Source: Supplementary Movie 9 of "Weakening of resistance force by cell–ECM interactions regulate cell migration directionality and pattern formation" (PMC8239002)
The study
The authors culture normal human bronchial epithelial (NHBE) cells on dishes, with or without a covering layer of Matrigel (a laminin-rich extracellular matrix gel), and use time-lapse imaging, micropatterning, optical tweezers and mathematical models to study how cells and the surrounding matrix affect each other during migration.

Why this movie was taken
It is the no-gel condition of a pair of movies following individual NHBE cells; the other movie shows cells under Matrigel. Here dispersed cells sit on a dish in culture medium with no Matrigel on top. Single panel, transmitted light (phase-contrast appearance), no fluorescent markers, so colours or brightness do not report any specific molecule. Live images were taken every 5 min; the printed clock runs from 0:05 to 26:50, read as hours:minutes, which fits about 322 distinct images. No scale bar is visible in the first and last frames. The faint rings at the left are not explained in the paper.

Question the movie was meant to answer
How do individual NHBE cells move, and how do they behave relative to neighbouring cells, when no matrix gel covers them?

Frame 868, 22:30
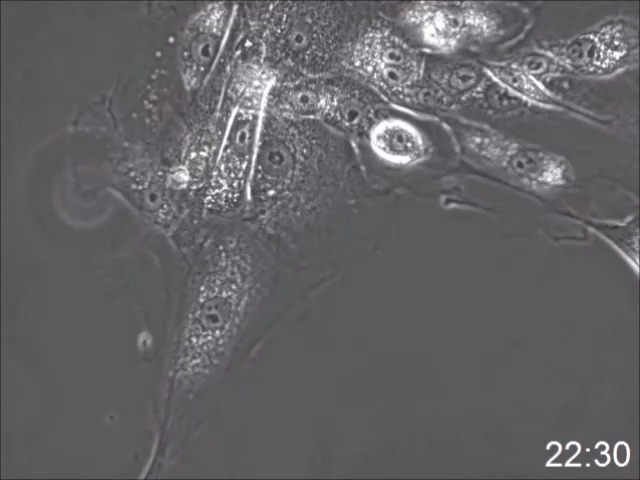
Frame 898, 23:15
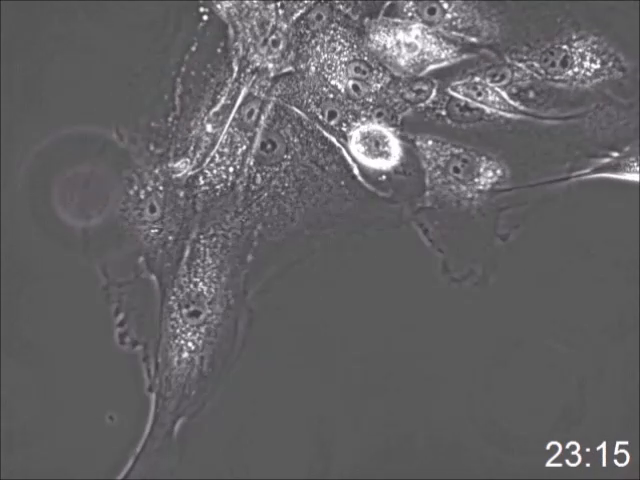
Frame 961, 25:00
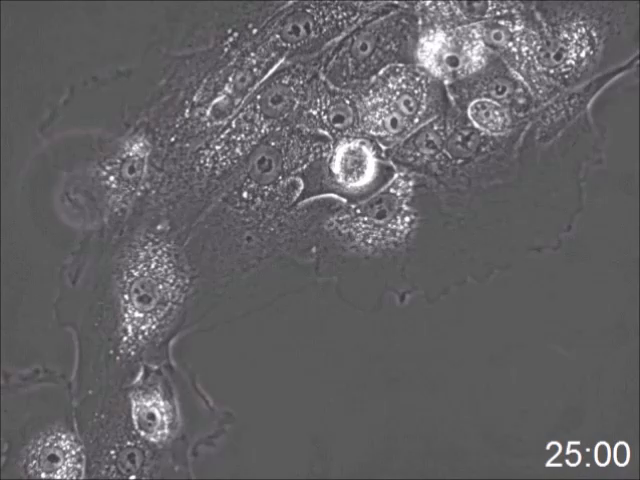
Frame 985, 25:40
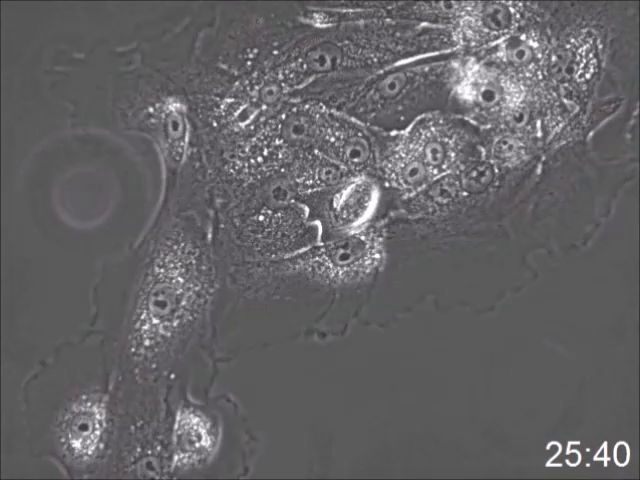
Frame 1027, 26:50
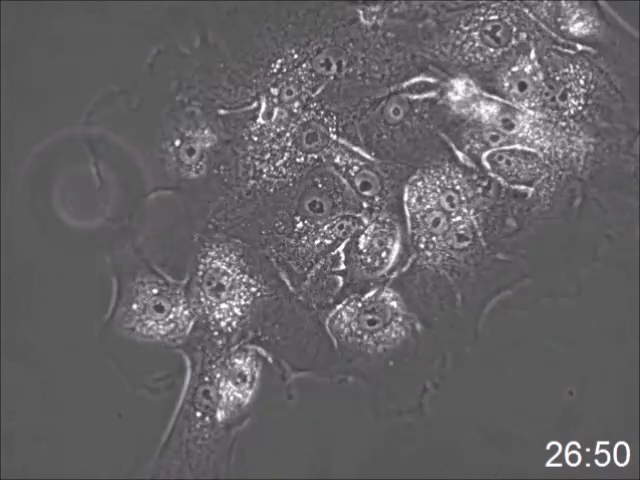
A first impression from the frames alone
A cell rounds for hours inside the sheet, then flattens with one nucleus and no division. Frames: the cell is a bright, rounded oval by about 22:30. Its nucleus and nucleoli are still visible near 23:00. From about 23:20 to 25:00 the centre is granular with no clear nucleus. The cell flattens after 25:20 and shows a single oval nucleus by 26:50, with no furrow or daughter. Established: normal epithelial mitosis usually loses the nuclear envelope soon after rounding and finishes faster. Inference: sustained contraction or crowding is most likely; mitotic delay followed by slippage to a tetraploid state is the main alternative.

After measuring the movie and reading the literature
A cell domes up for hours, then flattens
One airway cell in a loose cluster slowly rounded into a bright dome for nearly three hours and flattened again without dividing, more likely because it was temporarily taller than because it tried and failed to divide, although no DNA marker was present to prove it.

The tests that would settle this, a DNA, chromosome or nuclear-envelope marker and a measure of height or myosin, cannot be run on this movie. What follows concerns one cell.

A cell in a loose cluster of human bronchial epithelial cells becomes a bright oval dome, stays so for nearly three hours and flattens without dividing. That description holds. Its bright-pixel area rises from 585 at 22:00 to 1319 at 23:30 and declines to about 250 by 26:40. A nucleolus is readable until about 23:20, mostly unreadable until 24:50, and plain at 25:05. No furrow or second body appears.

Does the vanished nucleus mean a failed mitosis? The sister movie, under Matrigel, supplies two divisions. In both of the two examined, the cell becomes a near-perfect disc in about 5 to 10 minutes and splits 25 to 40 minutes later. The focal cell takes 90 minutes to reach peak brightness, stays oval, and shows its nucleolus for about 50 minutes while already rounded. In one control division nucleoli became legible 55 minutes after the furrow; the focal nucleolus is obvious when the cell has only begun to flatten.

The same cell, followed back to 18:20, probably lost and regained its readable nucleus earlier, most of 20:00 to 21:30, although another cell body overlaps it then. One other cell domed for about two hours and flattened undivided, and one bright neighbour lost and regained its nucleus.

Some evidence cuts the other way. The nucleus becomes unreadable just as rounding peaks, as mitotic entry would predict. The hidden interior resembles that of the dividing cells, and two computational attempts to follow the nucleolus failed. The early domed cell did not show a clear nucleolus returning in the frames checked, and a cell that brightened briefly under Matrigel kept its nucleolus visible. No full repeat was found in the two other movies opened.

I conclude that interphase doming is about 80% likely and mitotic slippage about 11%. What is seen is shape, brightness and timing. Crowding or contraction as the cause is untested.

The paper does not discuss the event. Fig. 3a happens to show the cell at 26:00, and its tracks stop at 16 h. The nearest paper opened, PMC10165398, describes enzyme-induced interphase rounding in HeLa cells; only the spontaneous, slow occurrence in one airway cell differs. Interest is low.

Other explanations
1. Mitotic delay with slippage, about 11%. For: near-round, nucleus unreadable about 85 min starting at peak rounding, no division, single nucleus after. Against: slow approach, nucleolus readable during the first 50 min of rounding, quick nucleolus return (yardstick n = 1), probable earlier loss and return. No plate or condensed mass recognised, but this imaging may not reveal one. DNA content not tested.
2. Partial detachment or riding on/sinking between neighbours, including abortive cell-in-cell entry, about 6% as a separate cause. For: bright crescents and curved edges enclose it. Against: it re-flattens as a separate cell. Not testable without z-stacks.
3. Early death or stress, about 2%. Against: it flattens with granules and nucleolus intact.
4. Focus, compression or display artefact as the whole effect, about 1%: neighbouring nuclei stay sharp while this one is unreadable. Repeated images arise because each 5-min image fills three file frames and do not create the change.

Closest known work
Nearest opened: PMC10165398 (passages), Dynamics of cell rounding during detachment. Same: rounding outside mitosis, through partial loss of adhesion and actomyosin remodelling, with cells able to re-spread after transfer. Differs: induced by Accutase in HeLa within minutes. What is left as new is only that one untreated airway cell appears to do this spontaneously over hours, with cell-cycle state unproven.
PMC4696517 (passages): mitotic MDCK cells round against confinement and divide; our cell does not divide.
PMC5505699 (passages): 16HBE bronchial cells; mitotic de-adhesion and rounding drives cell-in-cell entry after Cdc42 depletion, and detached interphase cells barely penetrate adherent hosts; no engulfment is shown here.
PMC8257792 and PMC3006339 (not opened; search-result openings only): mitotic slippage in cancer cells or under antimitotic drugs.

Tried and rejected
Automatic nucleolus detector: did not discriminate, discarded. Registered averaging to recover the nucleolus in the hidden window: inconclusive, and it sampled duplicate images. Movie 4 as a frequency control: cells too small. Calibrated sizes: not used, because the Fig. 3a scale bar would make cells implausibly large; all sizes are in pixels. The frequency of doming per cell was not counted. Movie 10 was not searched exhaustively for divisions or domed cells.

